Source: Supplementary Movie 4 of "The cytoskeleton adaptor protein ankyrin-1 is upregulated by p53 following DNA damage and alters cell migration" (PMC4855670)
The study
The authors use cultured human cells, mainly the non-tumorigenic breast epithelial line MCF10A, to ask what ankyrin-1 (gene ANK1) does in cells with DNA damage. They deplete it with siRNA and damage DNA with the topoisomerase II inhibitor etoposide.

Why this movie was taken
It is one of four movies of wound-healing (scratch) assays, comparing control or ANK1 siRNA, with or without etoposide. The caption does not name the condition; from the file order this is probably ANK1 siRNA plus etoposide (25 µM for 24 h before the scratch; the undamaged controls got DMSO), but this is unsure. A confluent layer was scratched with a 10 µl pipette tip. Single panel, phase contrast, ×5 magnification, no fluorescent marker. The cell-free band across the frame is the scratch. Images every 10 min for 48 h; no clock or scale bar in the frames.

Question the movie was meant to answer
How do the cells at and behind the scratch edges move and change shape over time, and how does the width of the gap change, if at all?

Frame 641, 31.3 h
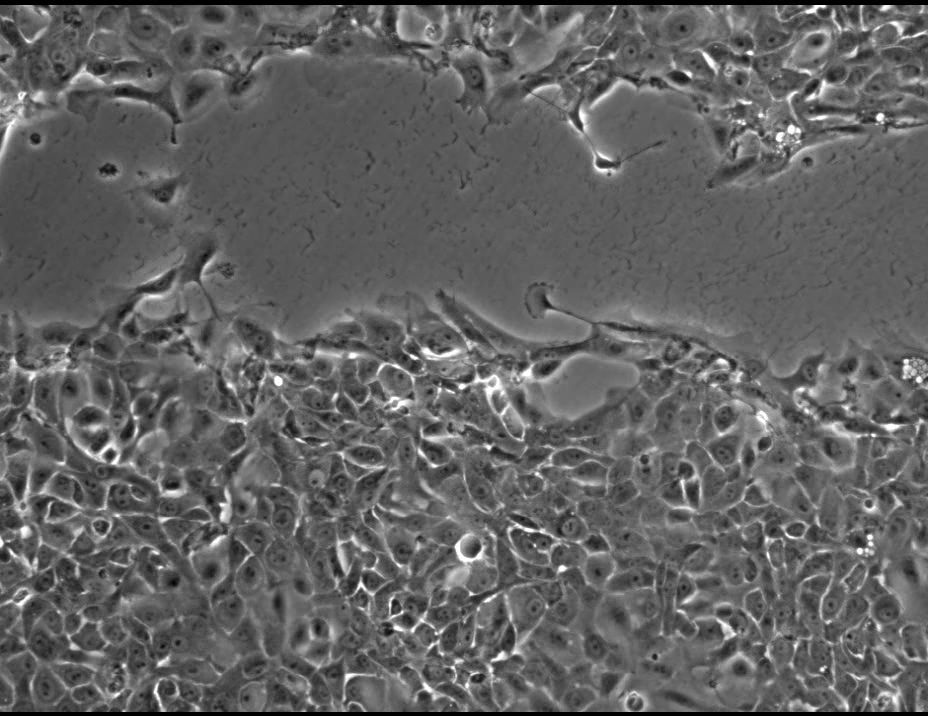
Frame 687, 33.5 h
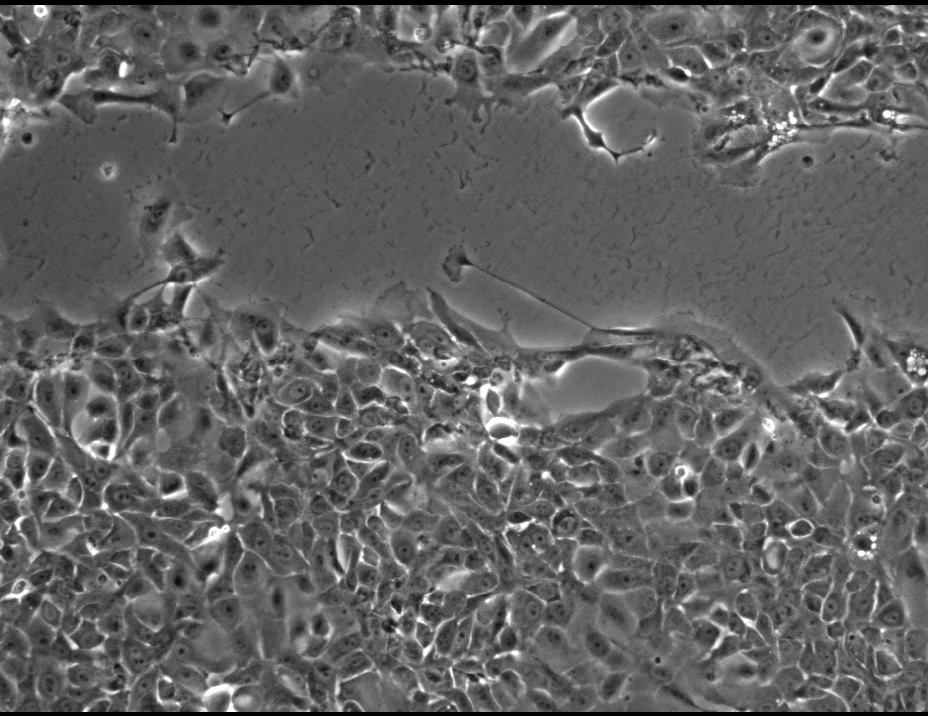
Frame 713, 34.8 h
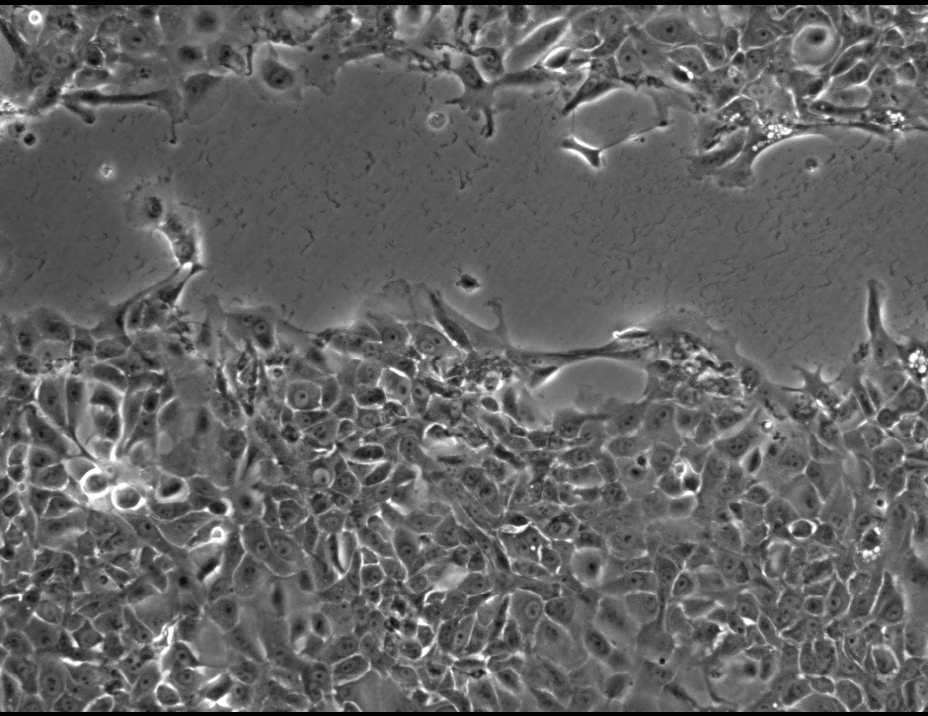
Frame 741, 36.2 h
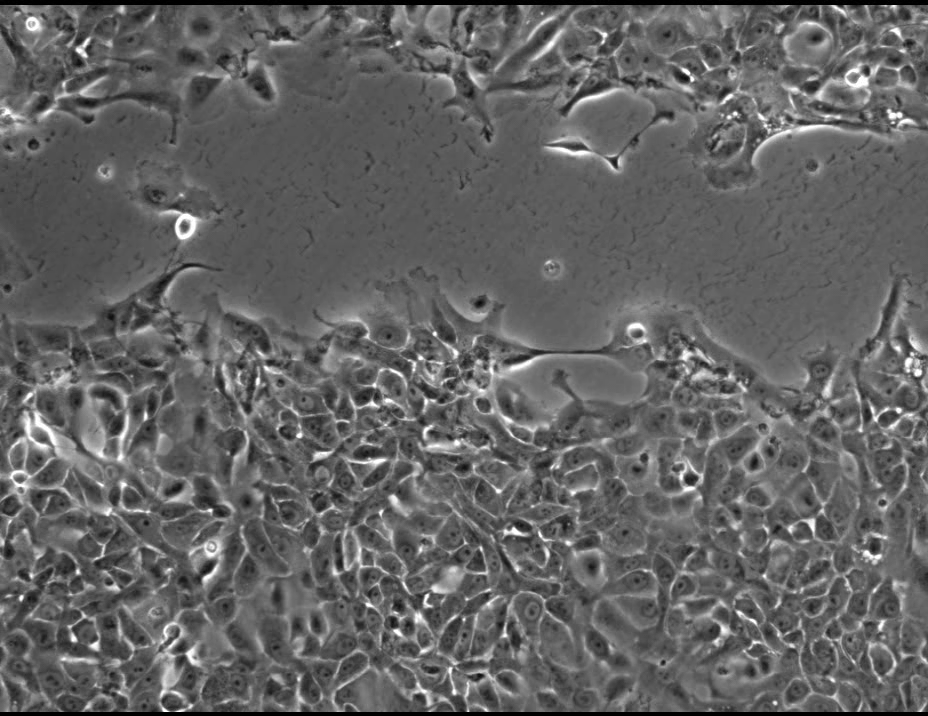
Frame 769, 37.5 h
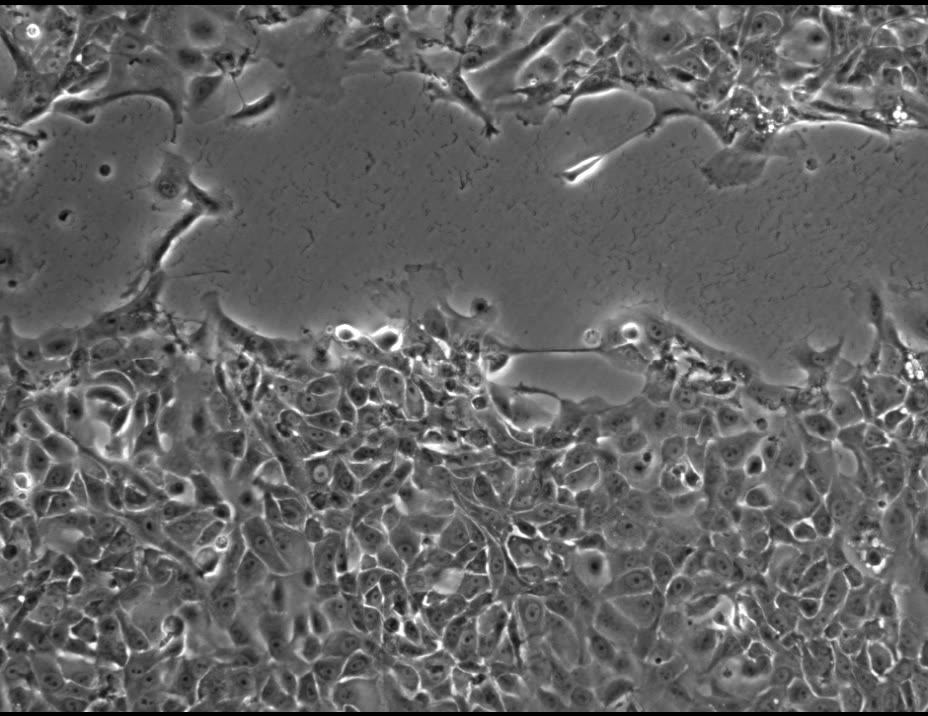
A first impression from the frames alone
Neighbouring cells round up together, stretch the surrounding cells radially, and a cleft then opens. Seen: at 33.7-33.8 h several cells are drawn abruptly toward one point. Two adjacent cells there are smooth and round from about 34.2 h, then apparently divide one after the other by about 36 h. As they flatten, a bright cleft opens beside the stretched neighbours. Established: cells entering mitosis round up through cortical tension and can pull on shared junctions. Inference: in a weakly cohesive sheet, mitotic rounding could itself start tears. Internal holes appear from 21 h and frequent division from 22 h, so division might be undermining this sheet instead of helping it close.

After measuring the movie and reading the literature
Dividing cells briefly open gaps that reseal
Two neighbouring cells that rounded up to divide drew in the sheet around them and exposed a small patch of dish that was soon covered again; across 22 divisions in this movie I saw no lasting tear begin, and the one large lasting hole I traced opened without a dividing cell beside it.

The test that the tearing idea needs, a blind census of clefts and divisions, was not done. The partial tests that could be run came out against it.

The event itself is real. Two flat, neighbouring cells retract at frames 693-699, are round by 703-709, and divide one after the other, at 717-721 and by 737. Motion around them converges at about 0.8 pixel per 10-minute step for two steps, eight standard deviations above other sites, and later reverses. Nothing comparable occurs in the fifteen steps before. Part of this is the rounding cells' own retraction.

The order of events differs from the first report. A small patch opens while the cells retract and is covered again as daughters and neighbours spread. The bright cleft near 36 h belongs to a third cell, which divides at 747 and covers most of it by 755-765. A larger gap next door was there by frames 627-649, before the pair rounded.

Across 22 divisions picked by eye in this movie, inward motion close to the cell exceeds the 95th percentile of 88 random sites in 21. Farther out, where neighbours lie, only 9 do. In 18 the motion then turns outward. A pull that reaches past the dividing cell is therefore shown for this event and a minority of others. In the probable etoposide control the counts are lower, 13 and 3 of 21; some onsets there fall outside the window.

In 0 of the 22 did I judge a new patch to remain bare 3.7 hours later, read by one person and not blind. A crude mask also finds no lasting gain: -19±30 px at divisions, +36±19 px at random sites. The one large lasting hole that I traced back grew from a slit between flat cells, with no rounding cell beside it. Enlargement of existing gaps remains untested.

The source paper's only scratch-assay main figure, Figure 5, shows closure, stills and tracks; the text read does not mention division-linked gaps. The principle is known from MDCK sheets, where leaks appear beside mitotic cells. The force, the state of the junctions and any role of ankyrin-1 were not measured. The best reading is ordinary mitotic rounding and respreading; the claim that division starts tears and undermines closure is not supported.

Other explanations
1. Division starts lasting tears that undermine closure (first reader), about 5%. The proper test, blind annotation of every cleft and mitosis, was not done. The tests that were run came out against it: 0 of 22 divisions left a lasting new patch by eye, no late gain in the crude mask, and the 1 large lasting hole traced back widened from a slit between flat cells over frames 417-525 with no rounded cell beside it. Enlarging a gap already open is not excluded: the older gap changed shape during the event.
2. Sheet tension pulls first and rounding follows, about 5%. No inward flow above control for 15 steps beforehand; a lead under 10 min cannot be excluded.
3. Death or extrusion, about 2%. Against: all three cells yield two spread daughters.
4. Halo taken for a cleft: likely for many thin bright rims in the strips, unlikely for the flat grey patches with sharp borders.
5. Drift, focus or repeated frames: rejected for this event.

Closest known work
Nearest paper opened: PMC11744050. MDCK sheets leak beside mitotic cells, especially at telophase, and alpha-catenin phosphorylation limits this. It describes Monster et al. 2021: rounding away from neighbours raises tension on their junctions, with clear gaps if neighbours cannot recruit vinculin (that paper not read; a guessed id was not in the collection). Same: gaps beside rounding cells. Differs: junction mutants and a leak assay, no scratch or DNA damage. What is left as new: only that transient patches that reseal are seen in this scratched MCF10A sheet.
Abstracts only: PMC7614879, PMC4696517, PMC7539203, PMC7423972 (rounding force and respreading); PMC13469578, PMC11525174 (hole formation and rupture).

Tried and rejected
Smooth-patch mask: rough only. At the event it gave 0 px before image 205, 54-153 at images 206-211, up to 289 at 214-222, 0 at 231, but it missed the bright patch at 723-727. First ring detector missed the pair in question; a wider one found both with many false candidates, so divisions were picked by eye: 22 here, 21 in the other movie, neither complete nor blind. Division rates not compared, since yield depends on cell size and density. The two dense movies kept about 10% extra images after duplicate removal. Not run: blind cleft census, flow in the dense movies.

